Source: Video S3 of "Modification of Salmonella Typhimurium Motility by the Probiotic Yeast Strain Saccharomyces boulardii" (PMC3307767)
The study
The authors film the bacterium Salmonella Typhimurium among human colonic T84 cells, with or without the probiotic yeast Saccharomyces boulardii, and track single bacteria by hand to measure their speed and the shape of their paths. They also measure invasion of the T84 cells.

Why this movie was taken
It is the yeast condition, to be compared with a movie of bacteria and T84 cells alone. Sub-confluent, growing T84 cells were incubated overnight with the yeast, then exposed to wild-type Salmonella (strain SL1344, flagellated, grown without shaking to preserve flagella) for 60 min before recording. The yeasts occur as single cells or groups and are much larger than the bacteria. Single panel, phase contrast, 40× objective, no fluorescent marker; only what lies in the focal plane is sharp. Images are about 0.1 s apart or less according to the paper; the exact interval for this file is not given and no clock is printed. 161 frames. Scale bar 10 µm.

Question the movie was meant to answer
How do the bacteria move when yeast is present around the T84 cells?

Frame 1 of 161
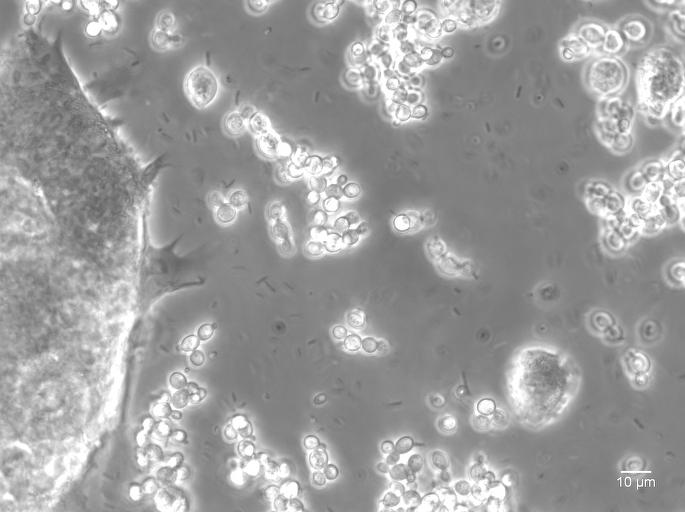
Three kinds of organism share this dish. A T84 epithelial island ends in a free edge with spiky, spread protrusions, as expected of growing, sub-confluent cells that still have open space to extend into. *S. boulardii* lies beyond it, as single round-to-oval cells about 4–6 µm across and as clumps and chains, some with small attached cells that are probably buds. The large granular round bodies, about 20 µm across, are probably rounded or detached T84 cells; so, probably, is a granular oval cell near the island, about 11 by 14 µm and too big for a yeast. Between them, *Salmonella* appears as dark rods a few micrometres long, sharp when they lie in the focal plane and blurred above or below it.

In other work, *Salmonella* swims by rotating flagella driven by ion flow across its membrane, alternating runs with reorientations. Swimming near surfaces helps it find host cells, which it then enters by injecting effector proteins that remodel host actin. Yeast could alter that search as a physical obstacle, through secreted factors, or by binding bacteria: *Salmonella* pili contact the *S. boulardii* wall, and mannose blocks the agglutination [PMC2811747].

After 60 min of exposure, many rods still lie free in the medium at varied orientations, while a few small dark bodies touch yeast. One still cannot separate swimming from drifting rods, or adhesion from chance overlap; the coming frames test that.

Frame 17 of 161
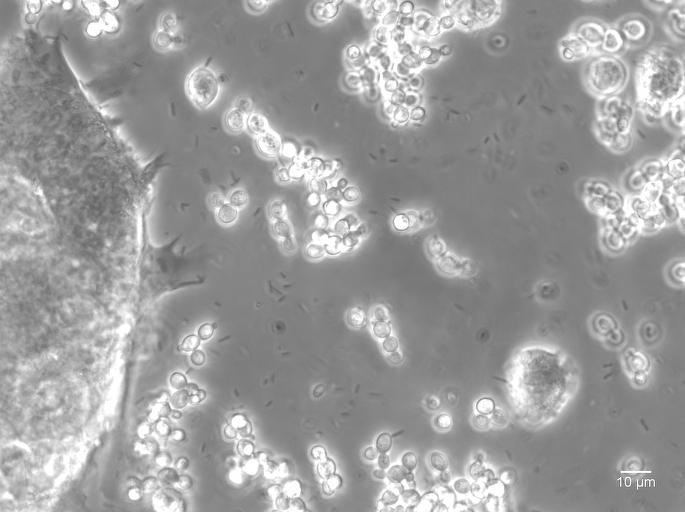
*Salmonella* is actively swimming here, and the yeast are not just passive, fixed obstacles. One short rod leaves the yeasts beside the big rounded cell and runs toward the T84 island along its own axis, covering about 37 µm in eight frames (4.6 µm per frame) while the yeast it passes hardly moves. Flow cannot explain that, so its flagella must. Many other sharp rods only turn and shift by about a micrometre, as weakly motile or Brownian cells would.

The central yeast chain bends, straightens beside its larger neighbour, then swings away from it with its own cells still joined. The budding group by the lower clumps also turns. *S. boulardii* has no flagella, and most other clumps stay put, so a general current explains this poorly. Bacteria pushing on or attached to loosely settled yeast probably supply the force, though local flow remains possible.

Some contacts outlast a chance crossing: a rod stays end-on at the turning budding yeast, and another stays at the tip of the large oval cell near the T84 island, probably a detached T84 cell. This supports adhesion without proving it. Elsewhere several rods cluster and reorient near the T84 protrusions, while the epithelial edge itself does not change at this timescale.

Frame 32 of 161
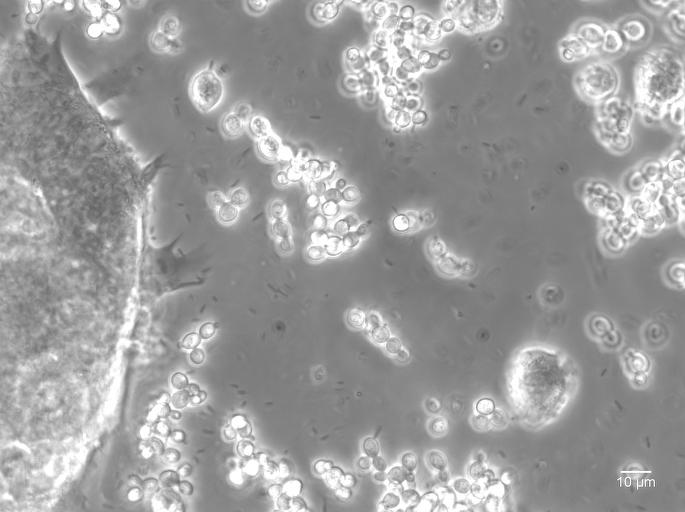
*Salmonella* now appears to split into fast-moving and slow or held cells. One rod on the far side of the medium runs about 37 µm in nine frames, roughly 4 µm per frame. In open space beside the T84 protrusions, however, two or three nearly parallel rods keep roughly the same position while their spacing and angles shift. They may be tethered to the substrate or to each other, though slow, weakly motile bacteria would look similar.

Loosely settled yeast keep moving too. The central chain swings back toward its larger neighbour and lines up beside it, so it rocks back and forth rather than drifting steadily. A short chain by the lower yeast clumps turns from upright to oblique, while nearby larger clumps hardly move. At the T84 edge, a blurred yeast group starts to sharpen while its surroundings keep the same focus, so it is itself changing depth, probably sinking. Such local, differing motion fits pushes from bacteria, small eddies or settling better than a uniform current.

The large oval cell still carries a rod at its tip, and the budding yeast by the lower clumps still holds one end-on, strengthening the case for adhesion. In other work, mannose-binding fimbriae mediate contact with yeast [PMC2811747], but this movie cannot identify the adhesin. The T84 edge itself stays unchanged.

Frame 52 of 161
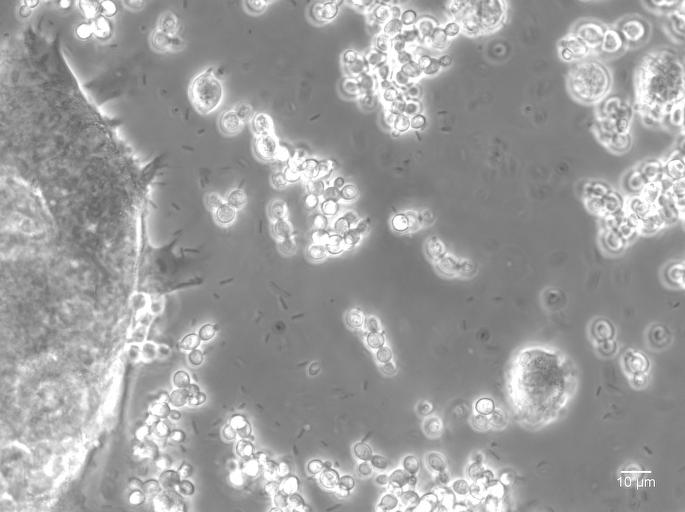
Some *Salmonella* now look anchored while others keep moving. One rod stays at the tip of a budding yeast beside the lower clumps and swings about its contact point, as a cell held at one end would. Rods also persist at the three-cell yeast group near the T84 island, beside a bright single yeast and at the large oval cell, so chance overlap becomes less likely. Elsewhere free rods still exchange places.

The rod group near the T84 protrusions fans out, then partly realigns end to end without leaving its spot. These cells are therefore not rigidly stuck; loose tethering or weak motility both remain possible.

The central yeast chain swings its free end while its upper end stays almost fixed, probably resting on the substrate or its neighbour, with bacteria or local flow supplying the force. At the T84 edge, a branched group of seven or eight yeasts comes steadily into view. Other yeasts and the T84 sheet keep the same sharpness, so the group itself moves through the focal plane, probably sinking onto or beside the epithelial margin. Yeast can thus still arrive at the host edge on this timescale, though nothing here shows that it binds.

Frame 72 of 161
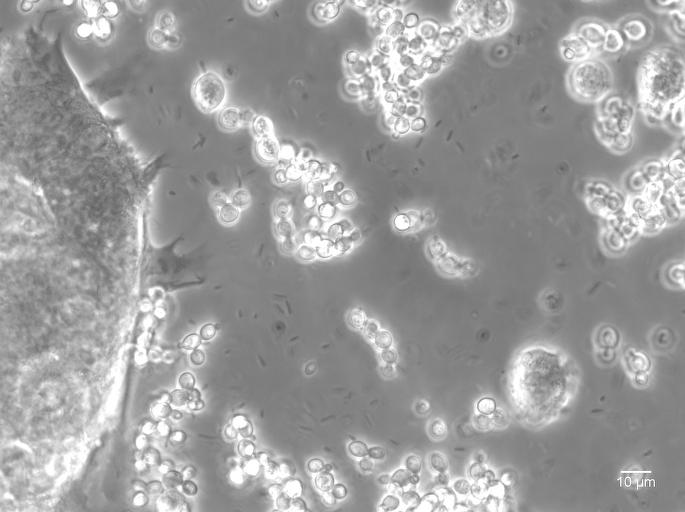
Loosely held *S. boulardii* clusters keep swinging about fixed points, while *Salmonella* goes on dividing between free and held cells. The central chain keeps its upper end in place and bows along its length. The short group beside the lower clumps turns back toward upright, reversing its earlier rotation. The lower end of the large clump near the T84 island swings about 3 µm toward the island and narrows the gap to the neighbouring chain, its upper end hardly moving. Two yeasts lower down, previously touching, move apart, so they were probably neighbours rather than mother and bud. These uncoordinated movements suggest local forces, from bacteria or small eddies.

The rods at the large oval cell and at the budding yeast remain while their angles change, strengthening the case for end-on attachment. Rods also stay along the top of the three-cell yeast group near the T84 island. In open medium, the loose rod group spreads and realigns in place, while other rods change position between frames, one running about 4 µm per frame. The yeasts newly in focus at the T84 edge keep rearranging among themselves, but the epithelial margin does not visibly change.

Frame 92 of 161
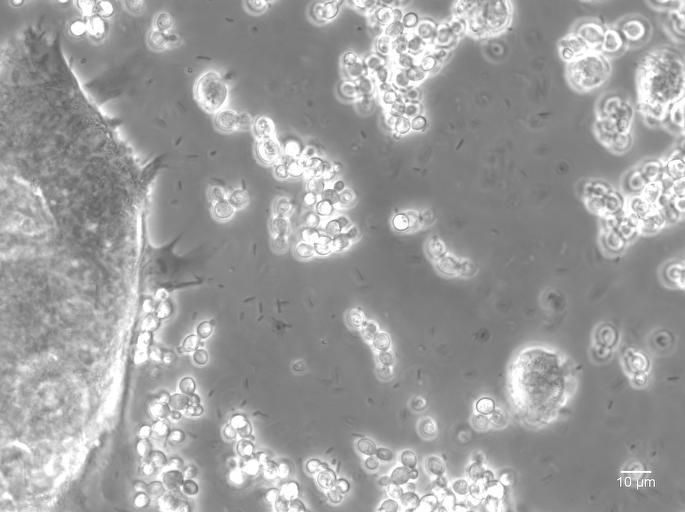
*Salmonella* makes both brief and lasting contacts here. In the open space beside the T84 margin, a crossed pair of rods comes apart into singles. Such meetings between bacteria are probably chance crossings rather than adhesion. Short rods still run fast: one covers about 31 µm in nine frames, roughly 3.4 µm per frame.

At the large oval cell, the rod at the tip does not leave. It pivots gradually from end-on to crosswise over some twenty frames and ends a few micrometres off the surface, still beside the same part of the cell. A loose tether would allow this, although a weakly motile rod lingering there is not excluded. The rod on the budding yeast also keeps its place at the cell's pole. Rods persist on top of the three-cell yeast group.

*S. boulardii* keeps shifting without a common direction. A small single yeast drifts about 3 µm toward the T84 island, while the budding group by the lower clumps moves little. The chain beside the large clump shifts about 1 µm toward the island, keeping its spacing from the clump. Local pushes or eddies still fit better than uniform flow. The T84 edge stays unchanged.

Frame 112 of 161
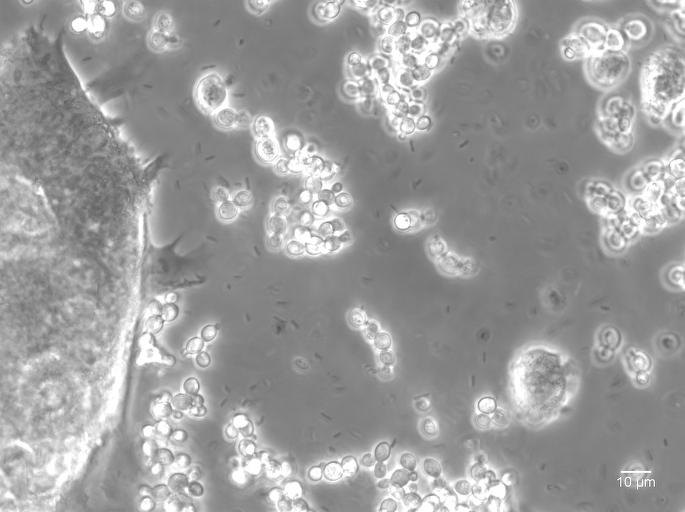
*S. boulardii* keeps rotating in local, uneven steps while some *Salmonella* stay with their yeast. The short group by the lower clumps swings quickly from oblique to nearly horizontal early in the interval, then largely holds that line, ending close to the budding group. The budding group also turns until its large cell stands upright, and the rod at that cell's pole turns with it. A bacterium that follows its yeast through such a rotation is the clearest sign of attachment so far.

A large granular body among the yeasts on the far side shifts by 5–6 µm while its neighbours barely move. The lower end of the large clump swings about 3–4 µm toward the T84 island, and the chain beside it shifts about 2 µm the same way, perhaps pushed ahead of it. The firmly settled yeasts move only with the T84 sheet, so no general flow is evident and the forces must be local.

Rods remain along the top of the three-cell group. The loose rods in open medium near the T84 protrusions stay together: two hold a V shape for many frames before separating, so they are slow, but whether they are tethered cannot be told. The T84 edge is unchanged.

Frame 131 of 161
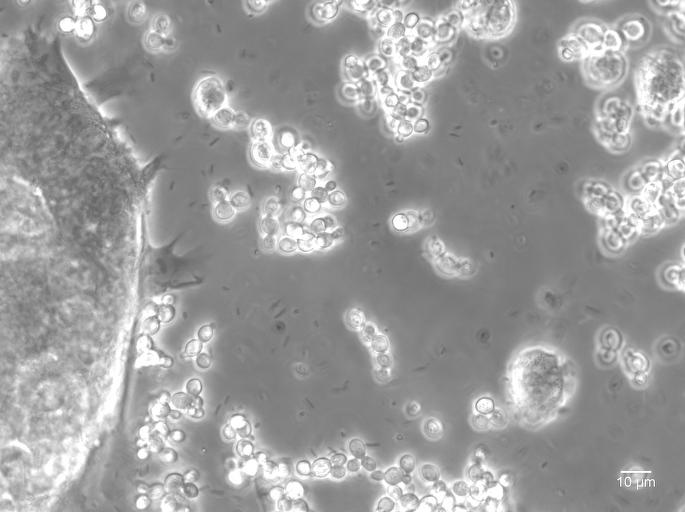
Loosely settled *S. boulardii* can be carried across the medium as intact groups, not only rocked in place. The budding group by the lower clumps hardly moves at first, then travels about 8 µm toward the T84 island and comes up against the neighbouring chain, its large cell still roughly upright and still carrying a rod. A small single yeast nearby shifts about 3 µm the same way, while its larger neighbour barely moves. The large clump keeps swinging its lower end toward the island, by about 2 µm, with the neighbouring chain shifting ahead of it. Other yeasts stay fixed relative to the T84 sheet, so the forces are local; pushing bacteria or small eddies could supply them.

In open medium near the T84 protrusions, slow *Salmonella* rods line up nearly parallel, fan out and spread again within the same small area; Brownian turning, weak motility or loose tethering all remain possible. Other rods swim fast: one short rod runs about 37 µm in seven frames, roughly 5 µm per frame, through the same medium. Fast and slow bacteria therefore share the same medium, so yeast nearby does not by itself decide how a rod moves. The T84 edge stays unchanged.

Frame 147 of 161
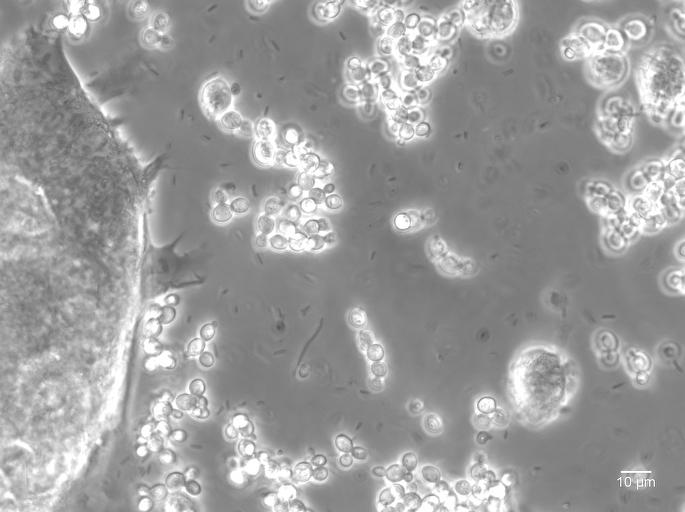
A very long bacterium now threads out between the lower yeast clumps and swims into open medium. It is probably a filamentous *Salmonella* that kept growing without dividing, or a chain of unseparated cells; an unrelated bacterium cannot be excluded. Its thin, flexible body, about 20 µm long, travels roughly along its own axis at about 4 µm per frame, while the small yeast it passes hardly moves, which argues strongly for self-propulsion over flow. At about 0.1 s per frame, that is near 40 µm/s, no faster than the short rods that run here. In other work, filamentous enteric bacteria carry flagella along their length and can still swim. It passes several yeasts closely without being captured, so yeast contact is not always sticky.

Other contacts end. The rod beside the three-cell yeast group parts from its yeast as that cell turns away, leaving a gap of about 3 µm, so it was not firmly bound. Another rod still swings end-on from a yeast in the short chain by the lower clumps. The slow rods in open medium keep rearranging in place. The budding yeast group creeps another 4–5 µm toward the T84 island, yet the neighbouring chain shifts away, reopening a gap, so they had met without firmly binding. The T84 margin stays unchanged.

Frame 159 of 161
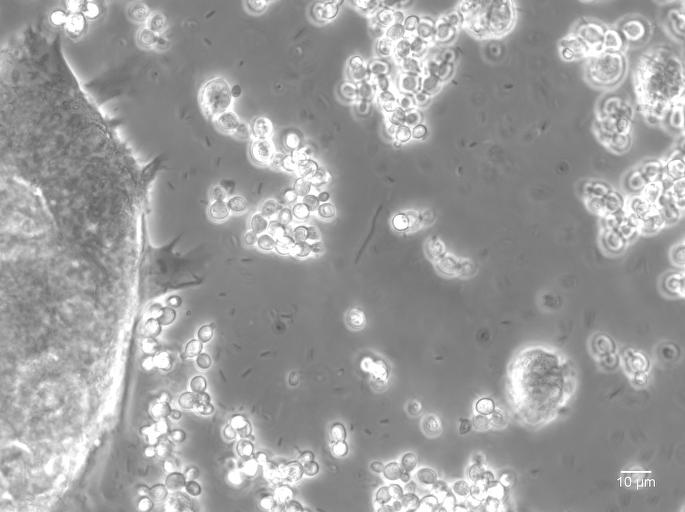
The filamentous bacterium keeps swimming steadily, crossing about 42 µm of open medium in 12 frames, or 3.5 µm per frame (roughly 35 µm/s if frames are 0.1 s apart). Its path is nearly straight and its slightly wavy body flexes without breaking, as expected if flagella along one long cell or unseparated chain push together. In other work, even *Salmonella* doublets swim straighter than single cells, at similar speed [PMC9325389]. It clears the yeasts on its route without being captured. The small yeast it leaves behind slips about 4 µm the opposite way, mostly early, possibly in fluid thrown back by the flagella, though that yeast also wandered before.

*S. boulardii* groups also tip in depth. The four-cell chain beside that route, now parted from its larger neighbour, shortens steadily as its cells brighten and overlap, so it is probably standing on end. Its lower end now stays put, which weakens my earlier idea of a fixed upper anchor. The budding group similarly rolls into an upright pair, and the large clump swings its lower end another 4 µm toward the T84 island.

Short rods continue rearranging in open medium; the T84 edge is unchanged. Yeast therefore coexists here with fast-swimming, slow and apparently held bacteria; its effect on average speed needs tracking against the yeast-free movie.

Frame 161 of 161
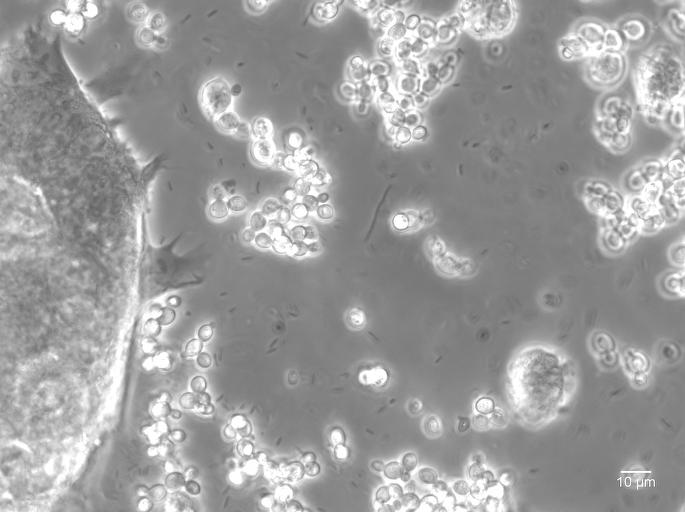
*Salmonella* is still swimming freely among the yeast as the recording ends. The filamentous bacterium advances about 7 µm in two frames along its own axis, matching its earlier 3.5 µm per frame. It passes between the large clump near the T84 island and the bright yeast opposite, neither slowing nor being caught, so its flagella probably keep driving it steadily.

In open medium, two short rods come to lie side by side, then slide partly end to end, while others there turn or leave the focal plane. A rod also appears beside the bright single yeast above the tipping chain between one frame and the next, probably swimming in from another depth. Contact with yeast is mixed: the sharp rod near the three-cell group now lies 4–5 µm clear of the cell it once touched, a blurred dark body remains over another cell of that group, and a rod is still fixed end-on to a yeast in the chain by the lower clumps.

The tipping *S. boulardii* chain swings from oblique to nearly horizontal and becomes more compact, so it is still rotating on loose support; most other yeast and the T84 edge barely change. Adhesion has therefore not stopped bacterial movement here, but this movie alone cannot show whether yeast slows it.

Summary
*Salmonella* moves through a crowded mix of T84 cells and loosely settled yeast, and different bacteria behave differently. The 161 frames span about 16 s or less if the paper's interval applies. Short rods repeatedly run straight at about 3–5 µm per frame (for example frames 1–9, 18–27 and 119–126), while most rods that stay in focus turn and wander, ending only about 1 µm away after seven frames. A few are held: one rod follows a budding yeast through its rotations from frame 1 to about 147, and another pivots from end-on to crosswise beside a large oval cell, probably a detached T84 cell. A rod on the three-cell yeast group parts from it (131–147). From about frame 137 a roughly 20 µm filamentous bacterium threads out of the lower yeast and swims past others at 3.5–4 µm per frame.

*S. boulardii* itself moves. The central chain swings, then tips on end (147–161). A yeast group comes into focus at the T84 edge, probably sinking (20–52). The large clump swings its lower end some 15 µm toward the island (52–161), with the neighbouring chain shifting ahead of it, and the budding group travels about 8 µm (112–131). Settled objects stay fixed relative to the T84 sheet, so the forces are local. The T84 margin shows no visible invasion response.

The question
The movie answers partly. With yeast present, *Salmonella* shows no single mode of movement: some rods run straight and fast, most wander locally, and a few stay with yeast. Frames 1–9 show a short rod swimming about 37 µm without capture, frames 72–112 show a rod turning with its budding yeast, and frames 92–131 show slow rods rearranging in open medium.

Whether yeast slows bacteria or changes their paths is not settled. In the paper's yeast-free movie, followed rods behave much the same over seven frames (median net 1.3 µm against 1.1 µm here, with 8% running straight in both). That comparison is one field each, assumes equal frame intervals, and misses fast rods that leave the focal plane. It needs a confirmed interval and full single-cell tracks.

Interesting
1. A filamentous bacterium swims as straight as the running short rods and at similar speed. It could be a *Salmonella* with blocked division, an unseparated chain or a contaminant. Propulsion is nearly certain, identity only probable. Membrane and DNA stains would reveal septa, flagellar staining would show its motors, and a *Salmonella* reporter would identify it.

2. Yeast groups rotate, travel and tip without a common direction. Bacterial motility may stir them, which could change how yeast meets bacteria or epithelium. In the paper's movie of strain M913 with yeast, no rod runs and the yeasts I followed shift 3 µm or less over 310 frames, which fits this idea, though its interval and yeast density may differ. Confidence is moderate, because settling and eddies remain possible. Comparing paralysed *motA* bacteria, yeast alone and passive beads would separate the causes.

3. Some rods stay on a yeast as it turns, while others touch and leave. Yeast cells may differ in exposed wall ligands, or bacteria in fimbrial expression; mannose blocks *Salmonella*–*S. boulardii* agglutination in other work [PMC2811747]. Attachment is fairly convincing on the budding yeast; the mechanism here is a guess. Labelled bacteria, contact-time measurements, added mannose and a *fimH* mutant would test it.

